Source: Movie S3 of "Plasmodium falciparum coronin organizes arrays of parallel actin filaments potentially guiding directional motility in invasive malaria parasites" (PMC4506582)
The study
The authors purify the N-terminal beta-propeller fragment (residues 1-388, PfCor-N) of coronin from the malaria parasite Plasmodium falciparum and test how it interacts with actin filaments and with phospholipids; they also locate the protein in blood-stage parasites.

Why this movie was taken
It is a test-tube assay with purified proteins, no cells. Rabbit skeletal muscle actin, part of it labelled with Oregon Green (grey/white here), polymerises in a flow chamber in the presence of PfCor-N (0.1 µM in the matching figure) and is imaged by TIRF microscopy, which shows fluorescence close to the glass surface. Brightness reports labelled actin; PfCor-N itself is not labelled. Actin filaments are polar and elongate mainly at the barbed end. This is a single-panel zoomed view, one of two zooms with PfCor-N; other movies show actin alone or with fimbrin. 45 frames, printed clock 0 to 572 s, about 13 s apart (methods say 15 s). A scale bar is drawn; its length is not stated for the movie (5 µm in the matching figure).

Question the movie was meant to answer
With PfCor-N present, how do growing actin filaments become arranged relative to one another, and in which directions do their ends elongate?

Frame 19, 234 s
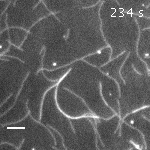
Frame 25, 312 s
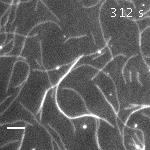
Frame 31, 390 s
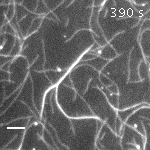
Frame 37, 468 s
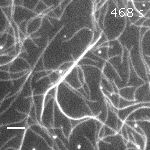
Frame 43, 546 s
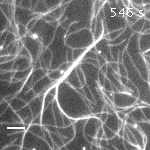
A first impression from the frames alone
A strand lengthens backward from the fork beside the curved bundle without zippering into it: candidate antiparallel neighbour that is refused. From about 286-312 s a faint strand emerges below the fork and hangs within about 1 µm of the curved bundle. Its free end moves away from the fork, by roughly 6-7 µm by eye between 312 and 429 s (5 µm bar). That is close to the single-filament rate, and opposite to the stem tip. It probably continues the filament that came down from above and reached the fork at about 195-273 s, so its barbed end probably points toward the arms' pointed ends. It lies at a very shallow angle to the bundle for over 100 s yet stays separate, while other filaments zip in over 13-26 s. Inference: side linking by PfCor-N may discriminate by polarity, not only by angle. This would be an internal control for parallel selectivity that the notes do not use. Alternatives are surface pinning, a height difference, or a strand peeling off the bundle instead of growing.

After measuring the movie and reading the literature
A backward-growing actin filament repeatedly touches a bundle
One actin filament growing the opposite way to a coronin-linked bundle lay against it for a few frames, came off and probably touched it again, so this movie does not show that opposite-pointing filaments are refused.

Tests first. To say that coronin refuses or weakly holds opposite-pointing filaments, one needs contacts scored by direction, contact lifetimes in actin alone, and marked polarity. None was done, so the cause is untested. What follows is one event.

Actin filaments grow mainly at one end, so tip motion reveals polarity. A strand emerges below the fork at frames 21-23 and its tip advances from 8.7 to 39.5 px by frame 36, 0.62 um per frame. The filament coming down from above grew at 0.62 um per frame before the fork, with no drift of its upper end. I infer one filament with its barbed end down. Its neighbour, the curved bundle, grew toward the fork, so the pair is antiparallel. The bundle does not dim, so the strand is not peeling off.

The claim that the strand stays separate fails. In frames 27-29 the bundle brightens from about 320 to 464-484 and falls to 352 by frame 31. It is bright again in frames 35-38 and 41-45, with a gap at 39-40. If every bright spell is the strand, it touches in about 12 of 19 frames. Other filaments cross there from about frame 33, so only the first contact is secure.

Counts do not settle polarity. Of 2 antiparallel contacts examined, none was refused: the strand touched and let go at least once, and a second filament seems to bend onto the bundle for about seven frames, with no clean intensity step. Of 2 probable parallel comparators, one joined the left arm within 3-4 frames (about 225 to 460), although part of the arm reads lower after frame 34. The other, in the second zoom, lay apart for several frames before merging. Late thickening of that second bundle could even be antiparallel overlap, but a bright spot confuses it. Linker at 0.1 uM is below the reported Kd of 0.956 uM, so failed contacts are expected by chance. Height is invisible here, and overlap can look like contact.

The paper already concludes exclusively parallel bundling and shows this field in Fig 5b without marking the strand. Polarity choice by bundlers is known; T-plastin makes both kinds. What remains new is a single reversible antiparallel contact. Frame intervals disagree between movie and text (13, 10 or 15 s), so I give rates per frame.

Verdict: an antiparallel neighbour, likely; refusal, no; weaker holding of antiparallel filaments, possible but untested.

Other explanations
1) Chance or geometry with no polarity rule (about 50%). For: linker 0.1 uM, below the reported Kd of 0.956 uM; a same-direction filament in S4 also lagged; the strand is crossed over the left arm and must bend to follow the curve; later contact seems to return. Against: the left-arm filament joined in 3-4 frames.
2) Height difference or surface pinning (about 10%). For: cannot be seen in 2D TIRF. Against: the strand swings from frame to frame, and brightening alone would not prove touching, since overlap at different heights would look the same.
3) A different filament below the fork (about 10%). For: the join is hidden at the crossing in frames 19-21 and whole-length fits are noisy. Against: equal rates and continuous position.
4) Peeling (under 5%). Against: no dimming of the bundle.
5) Repeated or spliced frames: rejected, all frame pairs differ.

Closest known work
Nearest opened: PMC4506582 (the source; same protein, same field): already concludes exclusively parallel bundling. Left as new: only that one antiparallel neighbour made at least one reversible contact. PMC9478642 (opened, passages): T-plastin bridges parallel and antiparallel filaments with nearly equal frequency by cryo-EM; same question, different linker and method. PMC10046292 (opened, passages): review of bundlers and parallel or mixed polarity. PMC4943629 (opened, passages): P. berghei coronin, cites the source for bundling; the passages read show no polarity test. PMC5404920 (opened, no match for antiparallel). PMC9479110 and PMC10949937 (fascin; search openings only, not opened). 7 searches of titles and abstracts found no coronin paper scoring antiparallel contacts.

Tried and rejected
Peeling: rejected. Left-arm event as an antiparallel zipper: considered because a tip points down in frames 22-25; dropped because the lower end then stays about 8-12 px from the arm base in frames 25-28 and doubling spreads toward the fork; still only probably parallel.
Measurements against my reading: (1) high bundle intensity at y 96-101 in frames 35-38 and 41-45, up to 613, above the frame 27-29 level, so the strand or others may attach lastingly. (2) The left arm at y 94-99 held 424-474 in frames 25-34 but later read 338-407 (35-45), so the comparator's lasting attachment is not clean there; the path measure at 16-24 px from the base stays about 400-530. (3) The second antiparallel candidate gave no intensity step. (4) The S4 bundle at y 98 rose from about 550 (frame 26) to 680-920 (28-36) as strands reached it, which could be antiparallel overlap; a bright spot also sits there, so undecided. (5) The S4 same-direction filament merged late. (6) Post-fork length fit is poor, r 0.82.

